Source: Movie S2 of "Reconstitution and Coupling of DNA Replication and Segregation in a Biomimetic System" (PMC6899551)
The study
The authors work with purified components, without cells, to build DNA replication and DNA segregation modules for a minimal synthetic cell. For segregation they use the ParMRC system of plasmid R1: the actin-like ATPase ParM, the adapter protein ParR and the centromeric DNA sequence parC.

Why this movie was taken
It belongs to the basic description of the segregation system in an open reaction on a passivated glass slide. Streptavidin beads (300-350 nm) coated with Cy3-labelled parC DNA are mixed with 5 µM ParM (30 % Alexa488-labelled), 250 nM ParR and methyl cellulose; 10 mM ATP starts the reaction. Widefield fluorescence, single panel. Green is Alexa488-ParM; ParR is unlabelled, and no separate bead (Cy3) colour is evident in the frames seen. Stated interval 20 s per frame, 84 frames; no clock is printed, and the delay after ATP addition is not given. Scale bar 10 µm.

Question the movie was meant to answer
How are ParM filaments arranged relative to the beads when many beads are present, and how does this arrangement, and the signal, behave over time?

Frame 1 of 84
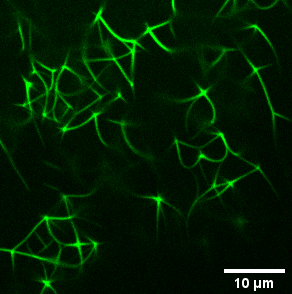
ParM is an actin-like ATPase that polymerises with ATP into polar, two-stranded filaments. Other work shows that bare filaments are dynamically unstable: once ATP hydrolysis reaches the tip, they collapse. ParR bound to parC caps one end, protecting it while adding subunits there. Filaments from two parC complexes can pair antiparallel, and their growth pushes the cargoes apart, which is how plasmid R1 segregates. Here each bead carries many parC copies and so stands in for a plasmid, while methyl cellulose crowds filaments into bundles. The experiment asks what architecture arises when many such organisers compete for one ParM pool, and how long ATP turnover sustains it.

Polymerisation is already well advanced. Alexa488-ParM forms bundles several micrometres long that converge on bright foci, probably the parC beads, though the beads themselves are not visible. One fairly isolated focus sends out several tapering arms like an aster, while in crowded patches bundles link neighbouring foci into polygonal meshes. Low signal between bundles suggests that filaments persist mainly where ParR–parC stabilises them. Many links are bowed, which could mean growth against held ends, but a single frame cannot separate buckling from passive bending. Nor can it show whether linked bundles are antiparallel.

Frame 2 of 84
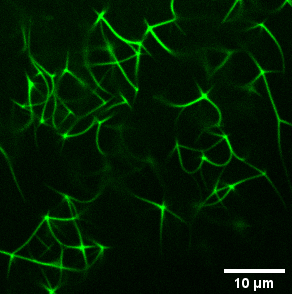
The network keeps its connectivity while several linked foci move apart, as expected if ParM bundles are still elongating between them. Most foci shift the same way, by up to about 1 µm, so much of this motion is probably flow or stage drift. Drift alone cannot change spacing, however. In the lower mesh, two foci at opposite ends separate by roughly another micrometre, and the strongly bowed bundle near the top spans a wider gap yet stays curved. Subunits adding at ParR–parC-capped ends would explain this, although sliding within bundles or tilting in depth could contribute. At least one short neighbouring span narrows, so separation is not uniform.

The isolated aster persists with its arms rearranged. In the crowded patch, one bundle's tip now lies beside a focus it previously met, hinting at slippage or a loosened attachment. A faint focus with a long arm blurs away nearby, more likely leaving the focal plane than depolymerising. Overall ParM signal is nearly unchanged, giving no sign of ATP exhaustion.

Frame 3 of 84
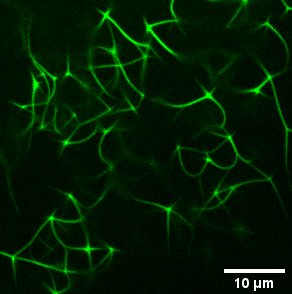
ParM bundles go on pushing linked foci apart. In the lower mesh the leftmost focus barely moves while the far right one travels about 1.6 µm, so the mesh widens by over a micrometre. Several single spans elsewhere lengthen by roughly 0.5–0.7 µm in 20 s. That is about 30 nm/s, the same order as ParM spindles in other reconstitutions, and fits insertion at ParR–parC-held ends. Such uneven displacement means flow or stage drift explains less of the motion than I suggested earlier, although tilting still limits single-span estimates.

In the crowded patch, arms from neighbouring foci now line up or meet across former gaps. Antiparallel capture may be creating these links, but crossing at different depths could look the same. Foci sharpening in the patch's upper part and beside the right-hand chain probably entered the focal plane rather than nucleated anew. Some bundles fade elsewhere, but overall ParM signal holds, so turnover still appears fuelled.

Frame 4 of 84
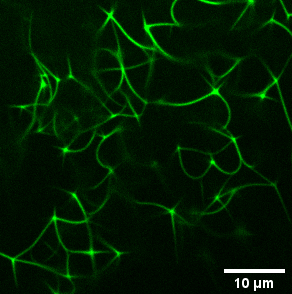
ParM bundles still lengthen between held foci, and the network now adjusts its connections as it expands. In the lower mesh, the far-right focus again draws about 1 µm away from the nearly stationary left one, while several inner spans gain about 0.5 µm. The curved link along the mesh's lower right fades to two stubs, so it either came apart or tilted out of focus.

The arm of the bright central focus now meets a focus at the crowded patch's edge, bridging a gap. This fits search and capture, but the arm's apparent gain of about 2 µm is too fast for the earlier growth estimate, so refocusing or joining with another arm probably contributes.

Growth does not separate every pair: at the patch's left side two foci approach by about 0.7 µm, probably because other bundles push or drag them. Many spans stay bowed as foci part, as expected for growth under confinement. Overall ParM signal shows no clear loss.

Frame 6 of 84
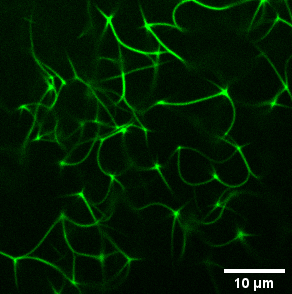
ParM bundles keep inserting length faster than their ends can separate, so the network both spreads and buckles. In the looped chain right of centre, the left focus stays put while the one below moves away by about 1.6 µm in 40 s, near 40 nm/s. The link above it sags more deeply although its ends part by only about half a micrometre. The lower mesh's left bundle also bends further while its span lengthens. Simultaneous lengthening and bowing favours filament growth over drift or passive bending.

In the crowded patch, a long bundle gains about 1 µm, and the focus at its far end comes to lie beside a neighbouring focus. Pushing along one bundle probably closes gaps elsewhere.

The central arm I described as bridging to the patch now ends in its own bright focus, with only a faint link beyond, so that apparent 2 µm gain was probably an unfocused bead joining two bundles. Two other foci sharpen and one on the right fades, probably moving in depth. ParM signal gives no sign of fuel exhaustion.

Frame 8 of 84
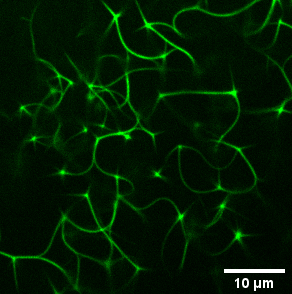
ParM bundles are now merging side by side while they lengthen, so bundles that left a focus separately come to share one path. In the lower mesh, two bundles that parted close to the left focus now run together before splitting, moving the fork by roughly 2 µm. In the crowded patch, a separate arc lies against its neighbour, and two bundles meet in a Y. Methyl cellulose probably drives this zippering by depletion attraction, perhaps aided by antiparallel pairing, although overlap in depth remains possible. The mesh as a whole is not getting sparser: the length of bundle in view is still increasing. These forks lack a bright focus, so not every vertex is a bead, as I had implied.

Growth continues: the long central bundle spans about 1.3 µm more after 40 s, a little over 30 nm/s, and straightens, so some separation came from unbending. One loop span gains nearly 1.7 µm while remaining bowed. The focus between these structures and the lower mesh loses its long arm, through shrinkage or tilting out of focus. Overall ParM signal shows no clear decline.

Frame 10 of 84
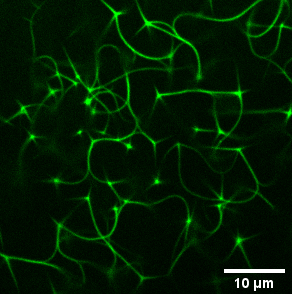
ParM bundles keep zippering together while growth inside them drives foci apart. In the lower mesh, two bundles leaving the upper-left focus now run together for about 3.5 µm before splitting, and the fork from the far-left focus moves out by another 2 µm. Near the top, the hooked arc merges with its neighbour.

The long central bundle offers the clearest evidence for elongation: its span grows 1.3 µm in 40 s, about 30 nm/s. It was nearly straight and now bows slightly, so unbending cannot explain this gain.

Within a shared bundle at mid-field, a second focus emerges and ends about 2 µm from the first, with separate strands rejoining below. One bead probably slid or was pushed along the bundle. The hairpin above them disappears, leaving a short straight arm; release followed by recoil or breakdown is plausible, as is defocus.

At the base of the right-hand loop, the upper focus advances 1.7 µm toward its nearly stationary neighbour, presumably pushed by the loop's growth. ParM signal shows no clear decline.

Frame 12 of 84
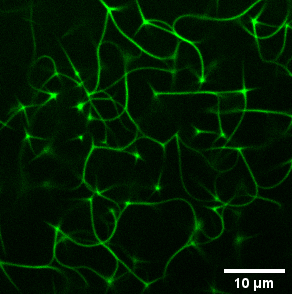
ParM arms are joining across gaps, making new links as older bundles lengthen. Near the top, an upper focus's dim arm meets the side of a hairpin, forming one bright bundle about 14 µm long that runs down to the crowded knot. At mid-field, two foci approach by about 1 µm and a straight link spans them. This fits antiparallel capture or depletion-driven zippering, although the frames cannot show polarity.

The long central bundle spans another 1.2 µm in 40 s, again near 30 nm/s. Its previous slight bow accounts for less than 0.1 µm, so this is mainly elongation. By contrast, the arc between upper foci widens nearly 2 µm largely by unbending, probably releasing stored elastic strain.

The bead leaving the shared mid-field bundle moves further out, supporting the earlier sliding or pushing interpretation. Below, two foci close from about 4 to 1.5 µm, showing that network forces can override local separation. The isolated aster blurs, more likely through defocus than collapse; most bundles remain bright.

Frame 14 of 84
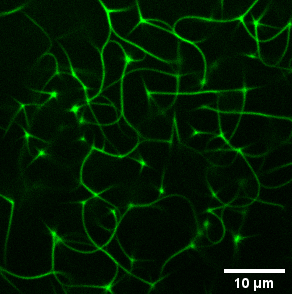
ParM bundles keep lengthening and zippering, while some links form as others are lost. The long central bundle spans about 1.3 µm more in 40 s, still a little over 30 nm/s, so growth has not visibly slowed. Near the top, two bundles that diverged at one focus now share a stem of about 3 µm. Most of it formed within 20 s, faster than that growth rate, which favours depletion-driven adhesion over new polymerisation.

At mid-field, a short link lengthens and pushes up its peak, folding the two legs there into a narrow hairpin. The long leg beyond loses most of its signal; detachment or collapse is possible, but so is tilting out of focus. To the right, two foci that had been joined and then showed only facing arms are linked again across about 4.5 µm, through recapture of one arm by the other or because the link returned to the focal plane.

Two blurred asters sharpen with their arms intact, supporting defocus rather than collapse. Overall ParM signal shows no clear decline, so ATP still appears sufficient.

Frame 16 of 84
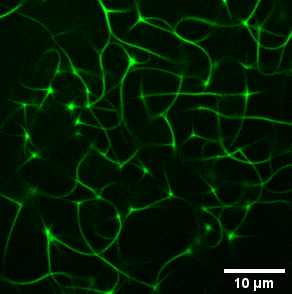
ParM bundles still elongate between ParR–parC-held ends, and that growth drives foci into neighbouring bundles, which then rewire. The long central bundle spans about 1.5 µm more in 40 s, nearly 40 nm/s, so insertion shows no sign of slowing.

At mid-field, the narrow hairpin's legs close into one link within 20 s, fitting depletion-driven zippering. The link's upper end then swings about 2 µm sideways and meets a descending arm, forming a longer path. The focus below moves nearly 2 µm onto an arched bundle, which now kinks there; its remaining arm no longer points toward the hairpin's base, favouring detachment over the defocus I allowed earlier. The arch beyond fades, so breakage or tilting remains possible.

In the crowded patch, a thin diagonal bundle joins a side branch and its far end advances while a smooth bow sharpens into a V, probably because it pushes there. ParM signal shows no clear overall decline.

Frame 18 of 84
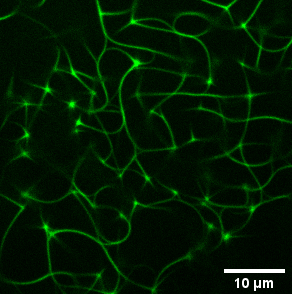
ParM growth keeps loading the mesh with compression, which the bundles relieve by bending, while swinging arms build new links. In the lower mesh, the thick bundle from the bright left focus sagged, straightens within 20 s, then arches the opposite way. Drift cannot reverse a bow, so changing end forces or a sideways push probably did this. Above it, a focus moves up nearly 2 µm and its side bundle closes onto its neighbour, again consistent with depletion-driven zippering.

Three arms now meet neighbouring foci: one swings toward the focus at its upper left, the small tripod reaches a mid-field focus, and the arm below the central bundle's right end joins the focus beneath. These fit search and capture, though depth overlap remains possible. Nearby, two foci close from about 3.5 to 1 µm, mostly within 20 s, too fast for growth, so stored strain or zippering probably contributed.

The central bundle spans another 1.2 µm, still near 30 nm/s. Total ParM signal holds, but its distribution has changed since the start: about a third more bundle length is in view, while a typical bundle is about a fifth dimmer. Similar amounts of ParM may be spread over more length, or bleaching may already contribute.

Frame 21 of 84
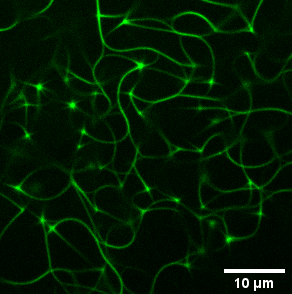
ParM growth still pushes beads apart and buckles confined bundles, while zippering reroutes the network. The clearest spindle-like event is left of mid-field: two adjacent foci joined by a short link separate from about 1.4 to 2.6 µm in 60 s, mostly in the last 40 s at roughly 25 nm/s. This fits insertion into paired filaments, though polarity stays unseen. The nearly straight bundle near the top bends into an S, and the lower mesh's thick arch rises further, as expected when length is added faster than ends can part.

The long central bundle merges with the diagonal crossing it, and their X becomes one curved path as the lower diagonal leg disappears, favouring zippering plus release. Its right end blurs, so it no longer gives a reliable growth rate. Just below, a bundle kinks sharply, then loses its middle within 20 s. Breakage at the strained kink is plausible, but its remnants still point toward each other, so tilting is possible. Overall ParM signal holds.

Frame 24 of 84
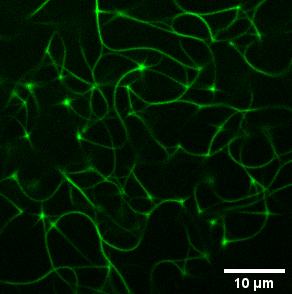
ParM insertion still separates paired beads. The two foci left of mid-field go from about 2.5 to 3.7 µm apart in 40 s, roughly 30 nm/s, so growth is not slowing. Within the next 20 s the lower focus disappears, while a faint arm still leaves the upper focus along the former link. Because part of the link remains, that end more likely tilted out of focus than broke, although release of the bead cannot be excluded.

ParM bundles also keep zippering. The central bundle's blurred right end becomes continuous with the bundle leaving the focus below it, and near the top a sagging bundle meets an arch and shares its crest, mostly within 20 s. That is too fast for growth and fits depletion-driven adhesion, perhaps with strain release.

Below the central bundle, the link that had lost its middle is continuous again, favouring tilting over the breakage I suggested. Elsewhere, the long S-shaped bundle's lower part fades, ambiguously. Total ParM signal is nearly unchanged because bundle length in view stays high, although individual bundles continue to dim.

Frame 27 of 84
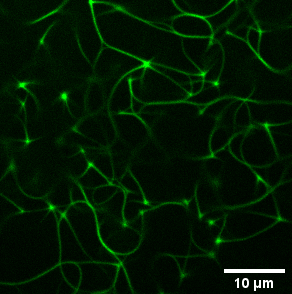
ParM links now hand a bead from one partner to another. Left of mid-field, the focus that had vanished returns within 20 s, still joined to its old partner by a curved link, so it had left the focal plane rather than broken away. It comes to lie about 1.7 µm from the focus below. A minute later that new pair is linked and 2.6 µm apart, separating near 25 nm/s, while the old link is no longer seen and the old partner blurs. Capture by the lower aster, followed by insertion, would explain this. A second pair forms above as a focus emerges beside the old partner and reaches about 3 µm at a similar speed. Both fit growth between ParR–parC caps, though polarity stays unseen.

Zippering is much faster. Near the top, the long wavy bundle snaps within 20 s onto arms of the bright focus below it, making two straight spans with little change in total length. Depletion attraction and release of bending strain explain this better than polymerisation. In the lower mesh, the thick arch likewise merges with the diagonal bundle above it.

Several bundles and foci left of centre dim and blur together, suggesting a shift in depth rather than filament collapse. Continued growth gives no sign of ATP exhaustion.

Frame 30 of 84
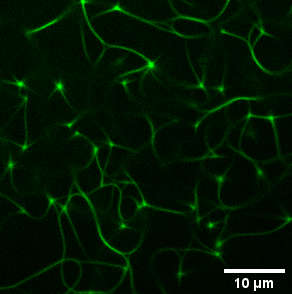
The network is opening up at its centre even though ParM insertion continues at the same pace. Over 60 s the long central bundle loses its left half, the big arc from the bright focus above it shrinks to a fading stub, and that focus loses its links to the foci on its right. In total about a fifth of the bundle length in view disappears, the first marked loss of the recording. Detachment or collapse of unprotected filaments could do this, but foci left of centre that had blurred sharpen into small asters, so tilting or moving in depth probably explains much of it. One detachment is clearer: below mid-field, an arched link straightens, then its tip lies about 1 µm off the focus it had met.

Growth persists elsewhere. The far-left pair separates from about 6.2 to 8.1 µm, near 30 nm/s, and a bowed lower-right link spans 1.7 µm more. The link entering the bright focus lengthens and arches, so it grew under compression. Because signal falls most through the centre while links elsewhere still lengthen, ATP exhaustion is unlikely.

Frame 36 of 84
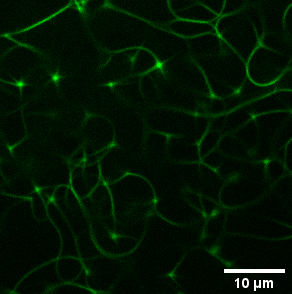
ParM insertion continues at nearly its earlier rate while the network keeps swapping connections. Right of centre, a linked pair separates from about 3.5 to 5.9 µm in 80 s, near 30 nm/s, before its outer focus leaves the field. The bright upper-middle focus and its left partner part from about 5.3 to 8.5 µm over 120 s, roughly 27 nm/s. At mid-left, a link spans about 2 µm more yet arches deeply, so its filaments lengthened under compression.

The long central bundle becomes continuous leftward again within about 40 s as a blurred focus beside it sharpens. This favours the depth change I allowed over collapse, although new zippering may contribute. Below, the thick bundle loses its lower fork and remains as a smooth U, fitting release of a strained junction, or defocus.

Bundles dim in the lower and right parts while upper ones stay bright. Such unevenness suggests tilt more than ATP exhaustion, though bleaching or early filament loss could contribute.

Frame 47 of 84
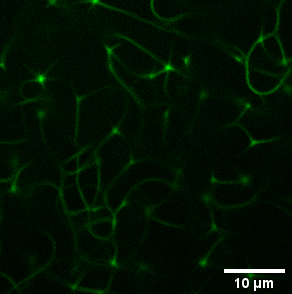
ParM insertion still separates beads, but the network is thinning into smaller asters and short links. A pair beside the long central bundle parts from about 2.4 to 5.5 µm in 140 s, roughly 22 nm/s. Its lower focus then vanishes as the link fades, through release or defocus. Another linked pair, right of centre, separates from about 3.2 to 5.2 µm in 80 s, near 25 nm/s, so growth is only slightly slower than before.

Connections are being lost faster than they are replaced. The central bundle fades within about 100 s, the upper mesh breaks up, and the thick U nearly disappears. Within 40 s, the rounded link between two right-hand foci loses its outer arc while both foci and an outward arm stay sharp, favouring rupture over defocus there. A ladder of crossed links forms around the former U, probably by capture or zippering.

ParM signal is now lower across much of the field. Uneven loss, a still-bright loop and continuing elongation argue against ATP exhaustion; bleaching, defocus and filament loss probably combine.

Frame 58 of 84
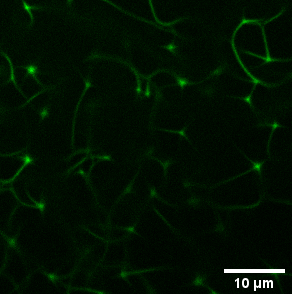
ParM insertion runs at full pace even as the mesh comes apart into single asters and isolated spindles. The right-hand pair that had reached 5.2 µm keeps separating almost linearly, to about 12 µm in 220 s. That is roughly 31 nm/s along a nearly straight link, so the slight slowing I noted before was not a lasting trend, and ATP and ParM still support growth.

A whole capture-to-release sequence seems to play out at the bright upper-middle focus. A neighbour comes within about 2.2 µm, a link forms, and they part to 5.6 µm in about 140 s (24 nm/s); the link then fades, by release or defocus.

The closed right-hand loop opens as its lower right blurs away, and its side straightens into a kink held by a short link to a focus below. That focus comes into view at the far end of an arm from another focus about 5 µm away, and both are visible together for one frame before the older one blurs. The two are therefore separate beads changing depth, and the new one then links to the loop, probably by capture or zippering. The ladder mostly dissolves and lower bundles blur, so filament loss and defocus remain mixed.

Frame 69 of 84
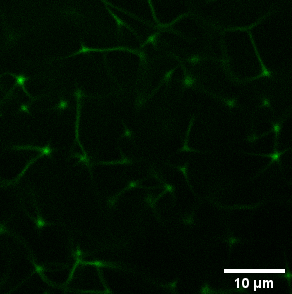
ParM insertion still separates individual pairs, but long links fail and much of the network resolves into small asters and nearly bare foci. Below mid-field, two thinly linked foci part from about 4 to 6 µm in 80 s, near 25 nm/s, so ATP still supports growth. The long right-hand spindle reaches nearly 14 µm, then its link fades to short arms, probably by release or breakdown, though tilting is possible.

Left of centre, two bowed bundles form a lens between shared ends. One thins, then a single, nearly straight, brighter bundle replaces both within 40 s, fitting zippering plus strain release. The mid-field arch likewise straightens after losing its two-footed end. New linking continues at lower left, where arms and foci form a small polygon.

The upper-right loop dims abruptly within 20 s, but its faint outline persists, favouring defocus over collapse there. ParM signal is lower overall; bleaching and filament loss probably both contribute.

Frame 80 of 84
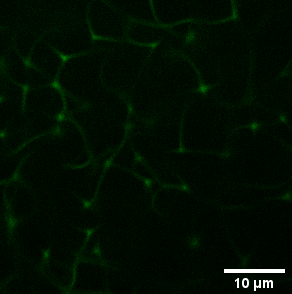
ParM insertion still pushes beads apart, although some links now grow more slowly, and new chains form while others disappear. Left of centre, a nearly bare focus reaches the upper part of the long bundle within 80 s, probably by capture or depletion-driven adhesion. It and the bundle's upper focus then separate from about 2.6 to 5.3 µm in 140 s, near 20 nm/s. The bundle beyond, first nearly straight, bends into an arch, as expected when growth meets a resisting end.

Below mid-field, one focus drives two neighbours away: one span grows from 4.2 to 7.5 µm in 220 s (15 nm/s), the other from 3.4 to 7.2 µm in 180 s (21 nm/s). This modest slowing could mean drag, fewer productive filaments or falling ATP.

The upper-right loop regains its outline before fading again, supporting defocus for its earlier dimming. The straight bundle left of it vanishes after its focus blurs, so collapse is unproven. ParM signal stays low, probably through bleaching plus filament loss.

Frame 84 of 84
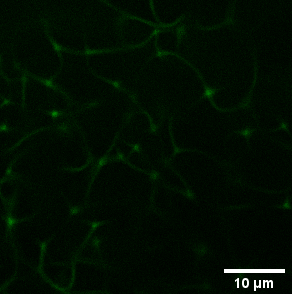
ParM insertion still powers segregation at the end of the recording. Below mid-field, the same central focus and its two neighbours part from about 7.2 to 8.7 µm and 7.6 to 9.2 µm in 80 s. Both rates are near 20 nm/s, so the slowing I noted has not deepened. At upper left, another span gains about 1.3 µm while bowing.

Connections remain short-lived. The bundle below that pair pulls away from a focus that stays sharp, favouring release over defocus. The top link parts within about 20–40 s into ends that no longer line up, suggesting rupture. Meanwhile, the upper-left arm merges with its neighbour's bundle, probably by zippering. Near the top, a short link bridges two foci, fitting capture.

On the right, what remains of the old loop's lower side becomes continuous with the bright focus to its left, and this link bows more deeply. Capture or a return to the focal plane could explain it; either way the loop has become part of a chain. ParM signal remains low, but over nearly 28 min a connected mesh has become sparse asters and chains with filament turnover still fuelled, so bleaching, defocus and filament loss explain the dimming better than ATP exhaustion.

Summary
ParM polymerises with ATP. In other work, ParR–parC holds one filament end and antiparallel pairing makes a bipolar spindle (PMC3794156), turning growth into a push. By the first frame, ParM bundles already radiate from foci, probably parC beads, and link them into meshes. Over the first 6 min, the faster linked foci separate at about 25–40 nm/s, and bundles that cannot push their ends apart bow. Bundles also zipper side by side, probably through methyl cellulose depletion forces. Bundle length in view grows by more than a third and peaks at about 5–8 min. From about 8.5 min, links are lost, first through the centre. Between 12 and 19 min, the mesh thins into asters and isolated spindles, yet one pair separates to about 12 µm at 31 nm/s. Later measured spans mostly grow at about 15–25 nm/s, still near 20 nm/s at 27.7 min. Typical bundles dim about fivefold, but continuing insertion argues against ATP exhaustion.

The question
With many beads, ParM forms asters around foci, and bundles connect several foci into polygons, loops and chains rather than only isolated pairs (frames 1, 8, 18). The arrangement is dynamic: foci separate, change partners (frames 24–27), and links bend, merge and fail. Total signal stays nearly level until about frame 21 because bundles lengthen as they dim; it then falls, fastest between about frames 25 and 40. The network is densest around frames 17–25, open by frame 36, and sparse and dim by frame 84, where foci outlast many links. The movie answers clearly for architecture and rearrangement, but only partly for the rest. Beads are not separately visible, so bead positions are inferred, and not every vertex is a bead. Polarity is unseen, and the causes of dimming cannot be fully separated.

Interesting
1. Dimming and growth come apart. Typical bundles lose about four-fifths of their brightness while the faster links still part near 20–25 nm/s, although fewer links remain to measure. Bundles look about a third wider late, so blur contributes but is too small to explain a fivefold loss. Released ParM would raise the signal between bundles, yet that falls too, which favours bleaching as one cause, alongside filament loss. Exhausting 10 mM ATP would need more than one ATP per ParM per second throughout. Fairly sure of the observation, unsure of the mix. Test: image fresh fields at low exposure late in the reaction, and add ATP or labelled ParM.

2. In the paper's two-bead movie, an isolated pair separates at about 83 nm/s, two to three times faster than the faster pairs in this mesh. Links pushing against each other, or many beads sharing one ParM pool, could slow insertion. Moderately sure of the difference; it rests on one pair. Test: vary bead density at fixed ParM and compare bundle length gained, not only span.

3. Bundles zipper over micrometres within 20 s, much faster than growth. Adhesion may therefore set network topology while insertion sets spacing. Fairly sure of the two timescales; depletion is likely but unproven. Link failure is less certain, because some foci that vanish return still linked. Test: vary methyl cellulose, polarity-mark filaments, and track Cy3 beads in three dimensions.

